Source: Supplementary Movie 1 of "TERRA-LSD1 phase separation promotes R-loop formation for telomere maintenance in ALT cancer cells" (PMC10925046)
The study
The authors use human U2OS cancer cells, which maintain telomeres without telomerase by the alternative lengthening of telomeres (ALT) pathway, to study the histone demethylase LSD1 and the telomeric RNA TERRA.

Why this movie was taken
A small-molecule dimerizer (TFH) is used to link LSD1, fused to mCherry and eDHFR, to the telomere protein TRF1, fused to Halo and GFP. TFH was added after the first time point. TERRA was not knocked down in this cell. The files disagree on whether the LSD1 is full length or lacks its N-terminal disordered region (ΔIDR). Left panel: composite; middle: mCherry-eDHFR-LSD1 (red); right: Halo-GFP-TRF1 (green), which marks telomeres. Live spinning-disk confocal imaging with a 100x objective, z stacks, about 5 min between frames; the printed clock runs from 0 to 186 min. Scale bar 5 µm.

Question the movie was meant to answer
How do the LSD1 and TRF1 signals behave over time, in distribution, number, size and brightness, once the dimerizer is added?

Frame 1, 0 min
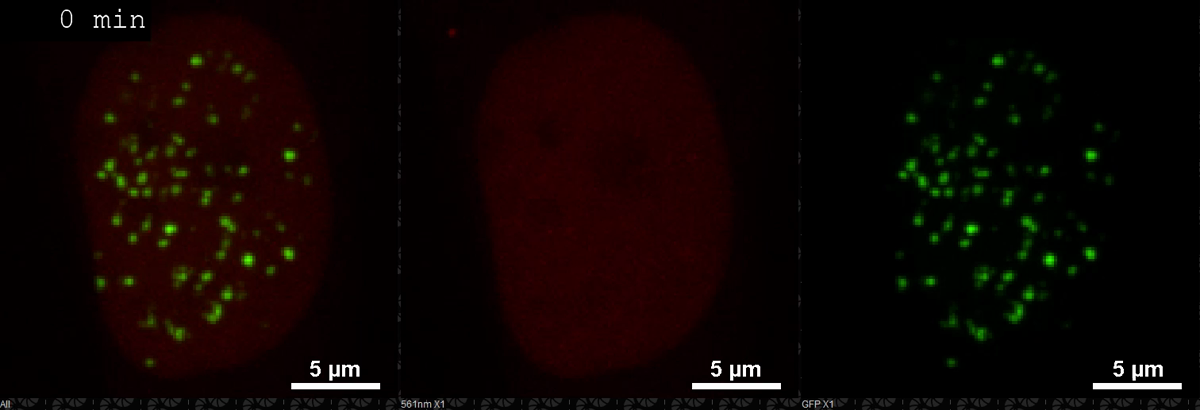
This U2OS nucleus keeps its telomeres long without telomerase: in ALT cells, telomeres copy sequence from one another by recombination, often while clustered in PML bodies, and their transcript TERRA can pair with telomeric DNA as R-loops. TRF1, a shelterin protein, binds the double-stranded TTAGGG repeats, so Halo-GFP-TRF1 marks each telomere or small group of telomeres. LSD1 is a flavin-dependent demethylase that removes methyl groups from histone H3, usually within chromatin complexes, and it has also been reported to bind TERRA. TFH should join the Halo tag on TRF1 to the eDHFR tag on LSD1, testing what concentrating LSD1 at telomeres does to them, including whether they grow, brighten or merge.

Before the dimerizer, the two proteins are largely separate. TRF1 occupies about 55 resolved foci scattered through the nucleus; their uneven brightness fits the very variable telomere lengths of ALT cells, though some bright foci may be clusters or overlapping telomeres. LSD1 is dim and spread through the nucleoplasm, thinner in a few patches that are probably nucleoli. Averaged over all foci it is only about 9% above its surroundings at TRF1 sites, more so at brighter ones, which could be slight natural enrichment or GFP bleed-through. Any endogenous, unlabelled LSD1 there would be invisible. This is the baseline for judging recruitment and any later change in telomere number or size.

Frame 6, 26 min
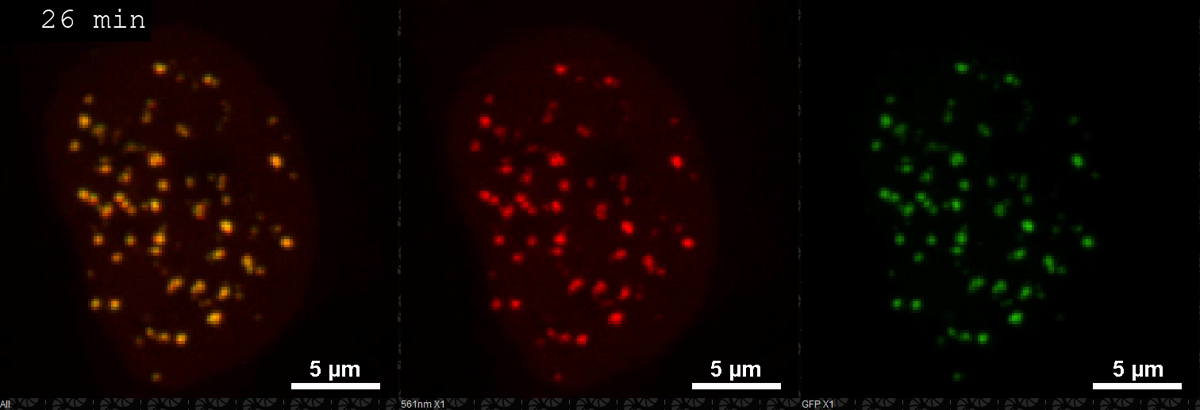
The dimerizer has worked: LSD1 has left the nucleoplasm and gathered on the telomeres. Faint LSD1 foci appear at TRF1 sites by 5 min, strengthen slowly until 21 min, then brighten sharply by 26 min, when median LSD1 at telomeres goes from about 3 to 5 times the nucleoplasm and the nucleoplasm dims by roughly 15%. That loss points to redistribution of existing protein rather than new synthesis. TFH presumably enters and attaches covalently to Halo on TRF1, while its trimethoprim end captures diffusing eDHFR-LSD1. The late jump could reflect dimerizer mixing slowly through the medium until it reaches the cell in bulk; LSD1 binding further LSD1 or TERRA is another possibility, but these frames cannot separate them.

Nearly every clear TRF1 focus now carries LSD1, so recruitment is general across telomeres. TRF1 foci remain numerous and scattered, with no obvious enlargement. A few neighbours lie close or overlap, but lasting fusion is not established. Their modest dimming could be GFP bleaching, energy transfer to nearby mCherry or a drift in focus, and need not mean TRF1 loss.

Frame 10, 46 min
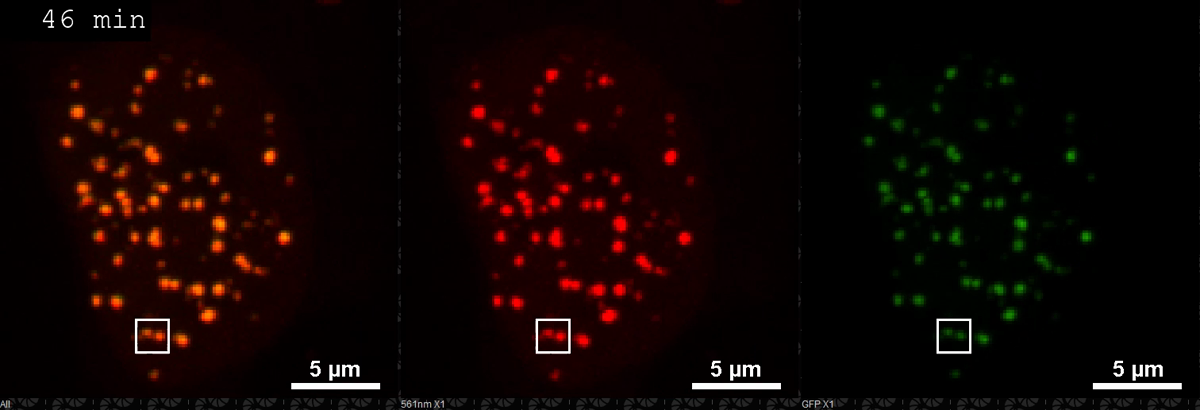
Telomeres keep loading LSD1, now at a slowing pace. The LSD1 foci brighten most between 26 and 36 min; after that the brightest sit at the display ceiling and cannot show further gain, but the dimmer ones below it also stay level from 31 to 46 min. The nucleoplasm dims further, as expected if the free pool is running down or TRF1-bound dimerizer sites are filling. The foci also look broader, but very bright spots spread on the image, so this does not yet show that telomeres have grown. TRF1 fades across the nucleus without gaining area, so the extra LSD1 is not matched by visible TRF1 accumulation; bleaching, energy transfer or focus drift could explain the fading.

Telomeres jostle without clearly merging. Near the nuclear centre, one elongated focus resolves into two neighbours by 41 min, and a lower pair looks compact at 36 min, then stretches apart again. Contact therefore can be brief or only apparent. The authors' box marks two telomeres near the lower nuclear edge, close together but still distinct at 46 min, their centres about 0.76 µm apart, making them a pair to follow for fusion.

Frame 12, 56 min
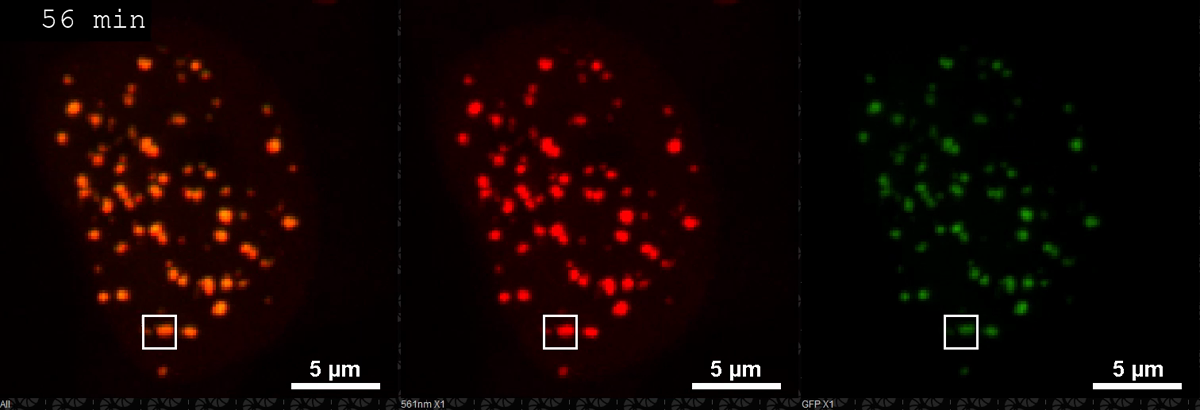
The boxed telomeres have come into apparent contact, the best candidate so far for fusion. Two foci near the lower nuclear edge stay distinguishable at 51 min, about 0.7 µm apart, then by 56 min form a single elongated body in both LSD1 and TRF1, so the telomeres themselves have approached, not just their LSD1 coats. A fainter third focus beside them remains separate, so the earlier "two telomeres" was incomplete. The joined body has not rounded up, so this may be early coalescence, two telomeres held side by side, or overlap below the resolution limit or in depth.

Constrained chromatin motion probably brings neighbours together; whether concentrated LSD1, perhaps with TERRA, makes them stick is a guess here. Another close pair near the nuclear centre also tightens, while one in the lower nucleus separates more clearly, so proximity alone does not guarantee joining. LSD1 still rises slightly on the dimmer telomeres, while the brightest are at the display ceiling, so recruitment has slowed but not clearly stopped. Most telomeres remain discrete.

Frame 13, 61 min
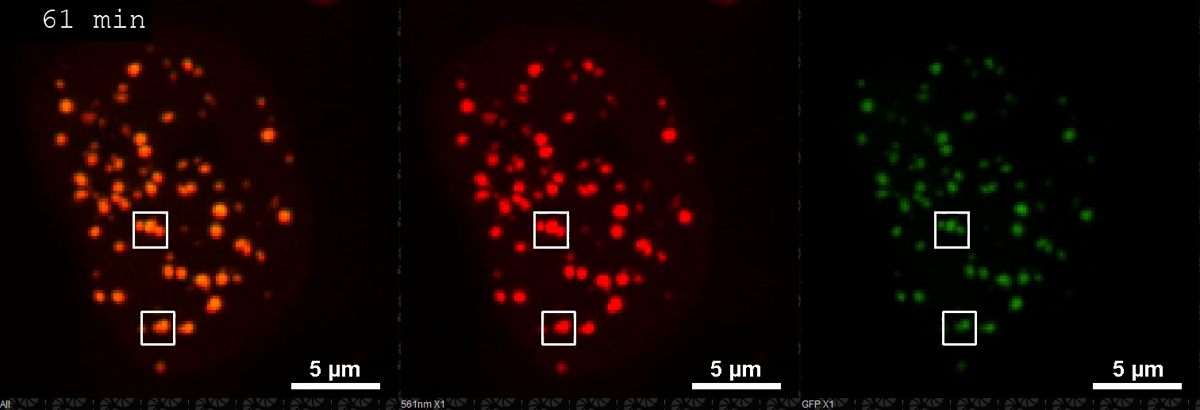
A second group of telomeres is now drawing together. Near the nuclear centre, a telomere that stood apart from a touching pair at 56 min has closed the gap, so three form a short continuous row in the newly added box. TRF1 shows the same row, so the telomeres themselves have come together, but their separate peaks, about 0.5 µm apart, mean this is contact rather than completed fusion. The original pair at the lower nuclear edge stays joined and looks slightly more compact, which favours lasting association over a passing overlap, although a tilt in depth could also shorten it.

Elsewhere contacts reverse: an overlapping pair above the centre and another near the left nuclear edge now resolve into distinct foci. Chromatin motion therefore probably keeps bringing coated telomeres into contact, and only some stay attached. If LSD1 makes their surfaces cohesive, as a condensate might, that hold is not yet strong or universal. LSD1 loading changes little over these 5 min, so the new contacts do not follow a burst of recruitment.

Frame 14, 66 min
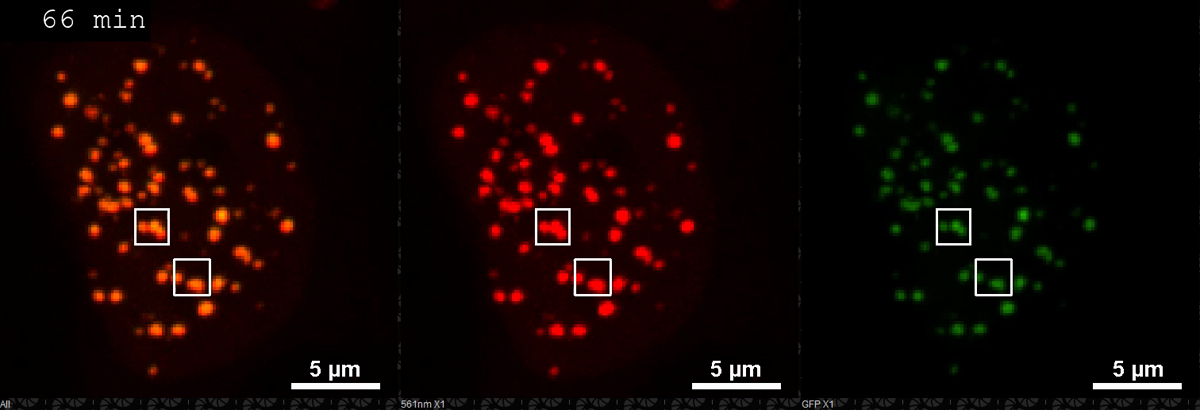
Telomere contacts are still being made and reshuffled, while a few persist. The three-telomere row near the nuclear centre holds together for a second frame, with peaks still separate in LSD1 and TRF1, so these telomeres stay attached without rounding into one body. The joined body at the lower nuclear edge also remains single and is somewhat rounder, strengthening the case for stable association there.

In the newly boxed group, the brightest telomere has become broader sideways, probably two telomeres overlapping, but its neighbours are still distinct. Two pairs above the centre also tighten into oblong bodies. To the left, the middle member of a loose trio shifts from one neighbour toward the other, suggesting that some contacts are weak enough to exchange partners.

Chromatin motion probably supplies these encounters; slow rounding could reflect a viscous LSD1-rich coat held back by telomeric DNA, though ordinary jostling or depth overlap could explain some pairs. LSD1 loading is essentially unchanged.

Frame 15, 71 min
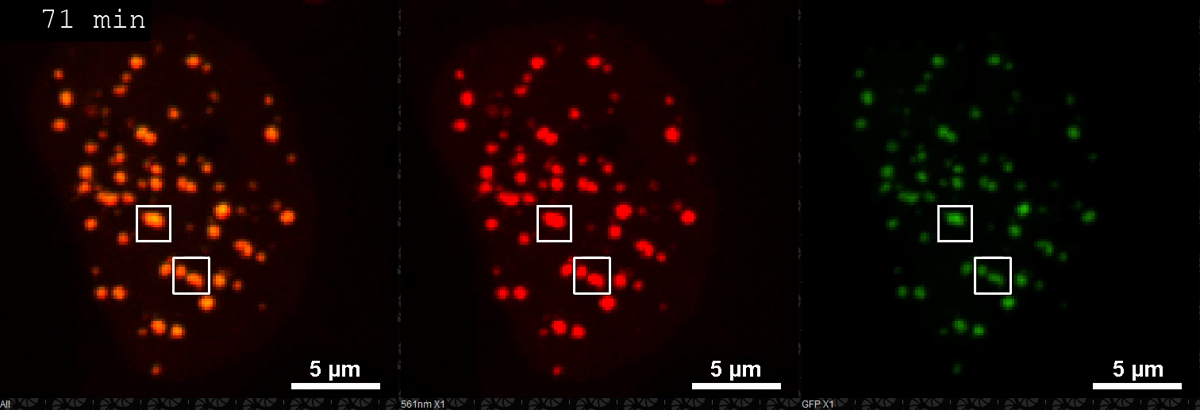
The three telomeres near the nuclear centre have drawn together into one broad body, the clearest step toward coalescence so far. At 66 min they still formed a row with separate peaks; now LSD1 and TRF1 both fill a single, shorter oval, about 1.4 µm long instead of 1.7. TRF1 has one peak there, and its summed signal matches that of the row once the general brightening of TRF1 in this frame is allowed for. The TTAGGG repeats and bound shelterin have therefore gathered, rather than one telomere drifting away. The body is not yet round, and stacking in depth remains possible. A cohesive LSD1 coat could pull touching telomeres together within minutes, but this is still inference.

In the lower box, the broad telomere body stretches obliquely and its left neighbour moves in almost to contact, making a chain with distinct peaks. Elsewhere contacts loosen: two pairs above the centre resolve into separate foci again, so the tightening noted at 66 min was transient for them. Most telomeres remain discrete, and LSD1 loading elsewhere is little changed.

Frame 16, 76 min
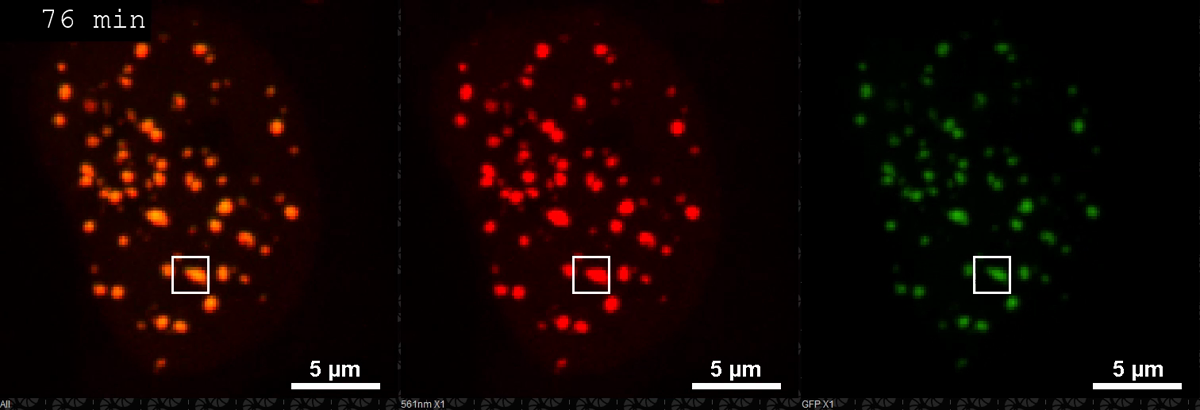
Telomeres in the lower group have now joined: the chain with distinct peaks at 71 min has become one tapered body in both LSD1 and TRF1, while the flanking foci stay separate. Its elongated, uneven outline suggests incomplete coalescence. If the LSD1-rich coat is liquid-like, fusion would be expected to continue into rounding, but telomeric DNA anchored to separate chromosomes probably resists it. Stacking in depth could give the same outline.

The three-telomere body near the nuclear centre persists as a single oval, so it has outlasted the contacts that reopened within one or two frames. Elsewhere the outcomes are mixed: a pair to the right of the lower group becomes more compact and a pair at the left closes its gap, whereas the pair above the centre separates slightly.

One broad LSD1 focus toward the upper left brightens with little TRF1, but this site carried clear TRF1 until 56 min and both proteins dimmed there afterwards. It is therefore a telomere moving in and out of focus rather than an LSD1 assembly away from telomeres. Most telomeres remain discrete.

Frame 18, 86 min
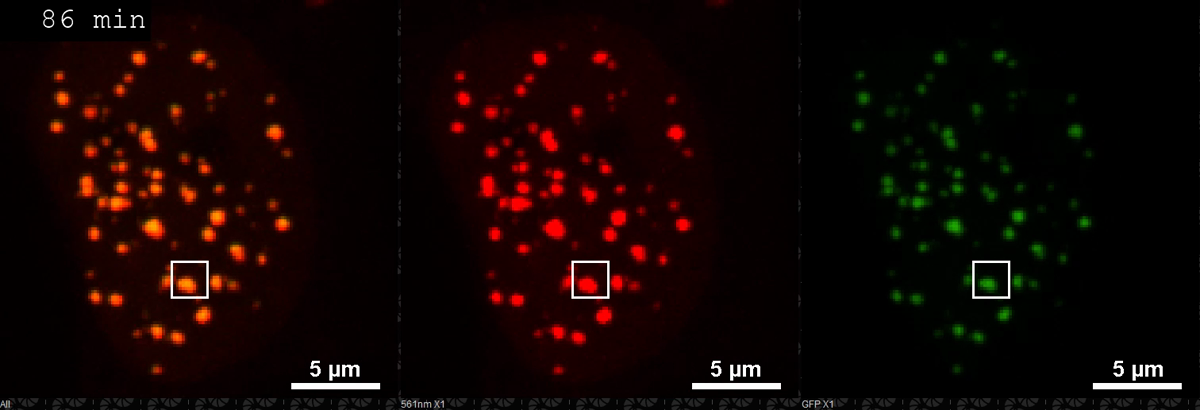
The joined telomeres are now relaxing toward rounder shapes, the behaviour expected if their LSD1-rich coats flow together. The boxed body is still elongated at 81 min, then shortens by 86 min into a compact oval in both LSD1 and TRF1, its aspect ratio falling from about 1.8 to 1.3, with its flanking foci still distinct. The three-telomere body near the nuclear centre also goes from an oblique oval to nearly round. Two bodies rounding in place makes chance overlap less likely, though tilting in depth could contribute. Rounding takes many minutes, so the material is probably viscous or held back by tethered telomeric DNA.

Contacts elsewhere remain selective. Left of centre, a telomere leaves its left partner, merges with its right neighbour by 81 min, and then nearly touches the left one again. The pairs at the left edge and above the centre become more continuous, but are still elongated.

The LSD1 focus toward the upper left regains TRF1 together with more LSD1, as expected of a telomere drifting back into focus.

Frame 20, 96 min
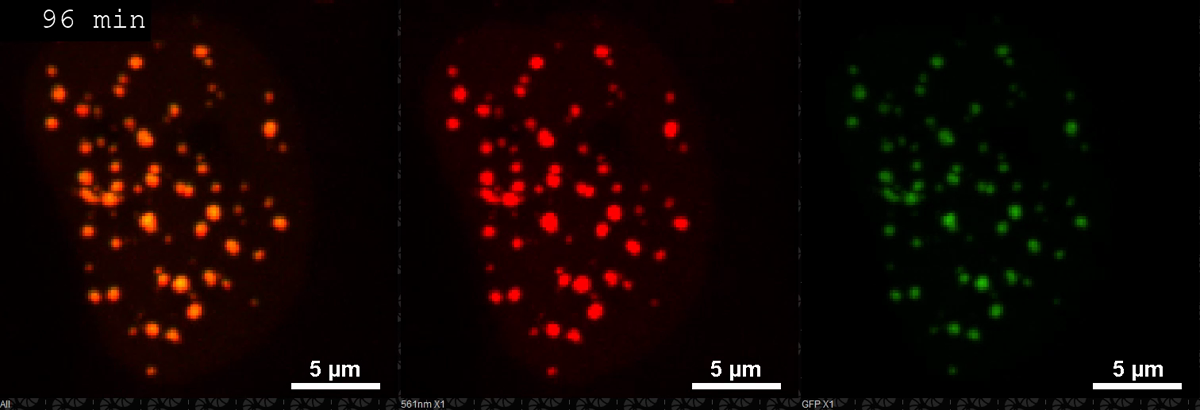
The joined telomeres in the lower group have now completed the relaxation expected of coalescence: their oval body becomes nearly round by 91 min and stays compact at 96 min. TRF1 condenses into one bright peak there, gaining more than the general brightening that TRF1 shows across the nucleus in these frames. Telomeric DNA and shelterin are therefore probably packed together beneath the LSD1 coat, although stacking in depth is not excluded. From chain to round body took about 20 min, slow enough to suggest a viscous coat or resistance from chromatin tethers. The joined pair above the centre also shortens into a smooth oval, but its share of TRF1 falls slightly, so one member may be passing behind the other. The three-telomere body persists as one nearly round unit.

Contacts still exchange. At the left edge, the more continuous pair noted at 86 min reopens by 91 min, and its lower member then lines up with the neighbouring cluster in a lumpy chain. Joining therefore seems to become durable only after telomeres coalesce, not at first touch. LSD1 loading looks steady.

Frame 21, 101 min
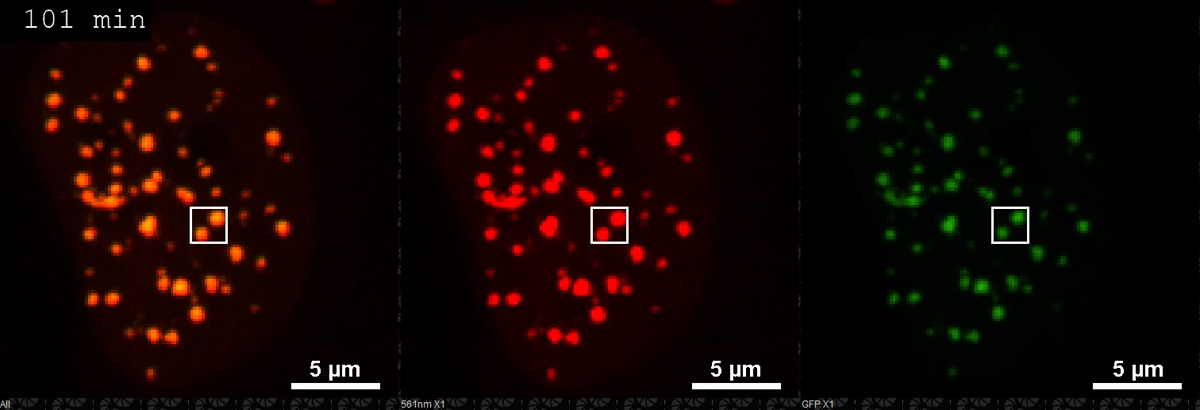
Telomeres at the left of the nucleus are now linking into a larger assembly. The lumpy chain of 96 min becomes a nearly continuous crescent in LSD1, and TRF1 follows the same arc, so telomeres lie along it rather than LSD1 alone bridging a gap. A liquid-like coat would tend to shorten this shape into a drop; its persistence would suggest that tethered telomeric DNA resists, or that contact is too recent. Several telomeres overlapping in depth could also look continuous.

The newly boxed pair right of centre has not joined: its two telomeres keep about the same spacing and separate TRF1 peaks, giving a baseline for a possible later fusion. Two telomeres near the bottom of the nucleus move almost into contact.

Earlier joined bodies hold. The lower group stays compact, whereas the three-telomere body near the centre now leans the opposite way, so it is turning or rearranging internally without splitting. LSD1 loading remains steady.

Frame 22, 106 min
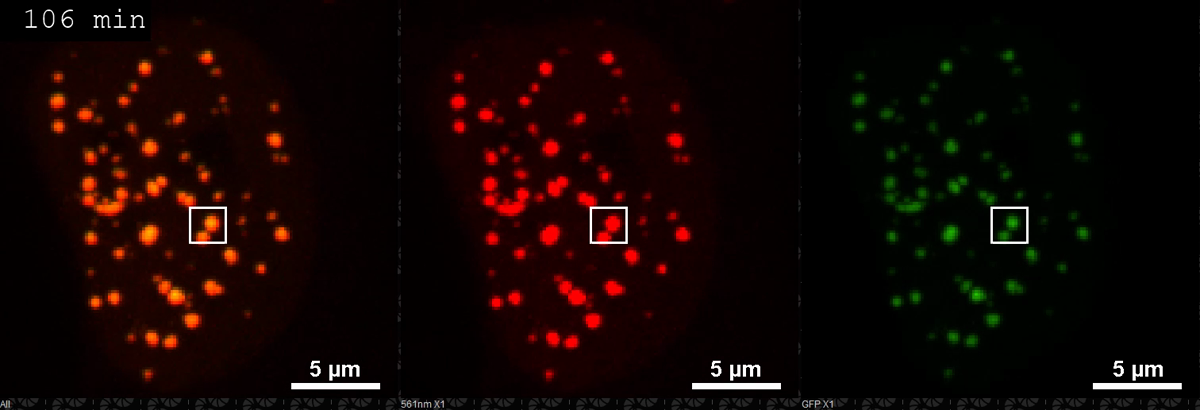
The boxed telomeres right of centre are starting to join: they have closed most of the gap seen at 101 min and their LSD1 coats now nearly touch, while TRF1 still shows two peaks. This is approach and first contact, not yet fusion, and earlier contacts like this have sometimes reopened.

Telomeres also move together in the lower nucleus. The round fused body there now touches its left neighbour, forming an oblique chain with a smaller focus at its end, and the pair to its right becomes one lopsided body. A coalesced telomere body can therefore apparently gain new partners, although overlap in depth remains possible.

The crescent at the left has not shortened into a drop. It bends into a deeper U, and its left member begins to pull away, supporting a loose string of telomeres, probably held by their chromosomes, rather than one fluid body. The three-telomere body keeps its oval shape, and LSD1 loading is steady.

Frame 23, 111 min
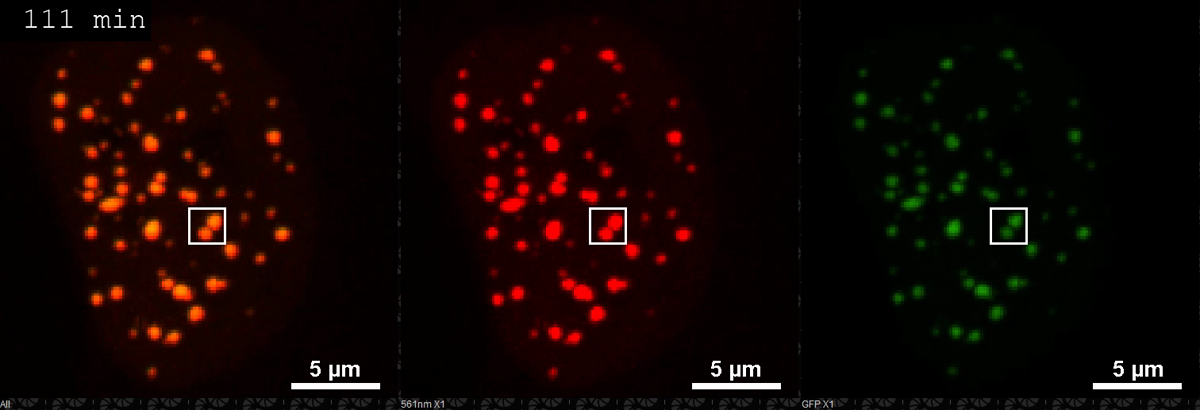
The boxed telomeres right of centre have moved from near-contact to firm contact: their LSD1 coats now join in a two-lobed body, while TRF1 still shows two peaks. The coats have met before the telomeric DNA has packed together, as expected if the LSD1-rich layer is the sticky part, though blur between bright neighbours could also fill the gap.

At the left, the U-shaped string has broken up. Its base shortens into a compact oblique oval, matched by TRF1, while the right arm detaches as a separate telomere. This amends the 106 min view of a loose string: part of it can condense, while other members probably are pulled away by their chromosomes.

The fused body in the lower nucleus enlarges toward its lower right, where two faint foci disappear, so it may have absorbed them, although they could have left focus. Its left neighbour stays attached but distinct. The three-telomere body remains single, and LSD1 loading is steady.

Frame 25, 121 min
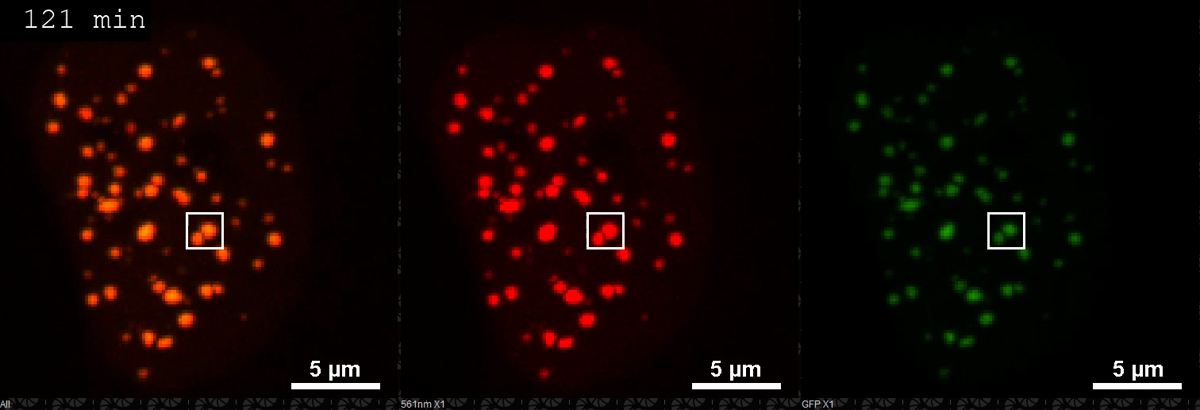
The boxed telomeres right of centre stay attached but do not coalesce. Their LSD1 coats remain in contact for 10 min as the pair turns slightly together, while two lobes and two TRF1 peaks persist. Contact is therefore outlasting many earlier encounters, but the step that packs telomeres together is slow here, probably because the coats are viscous or chromosome tethers resist.

The fused body in the lower nucleus is compact again at 116 min, and a faint focus reappears at its lower right, so the absorption suggested at 111 min is doubtful; brief overlap or a depth shift fits better. The lopsided body to its right likewise resolves into a large and a small telomere that still touch.

At the left, the condensed oval flattens and turns lumpy rather than rounding, suggesting its telomeres remain partly separate. The three-telomere body stays single, varying between rounder and oval. LSD1 loading is steady, so these differences probably reflect contact and tethering rather than new recruitment.

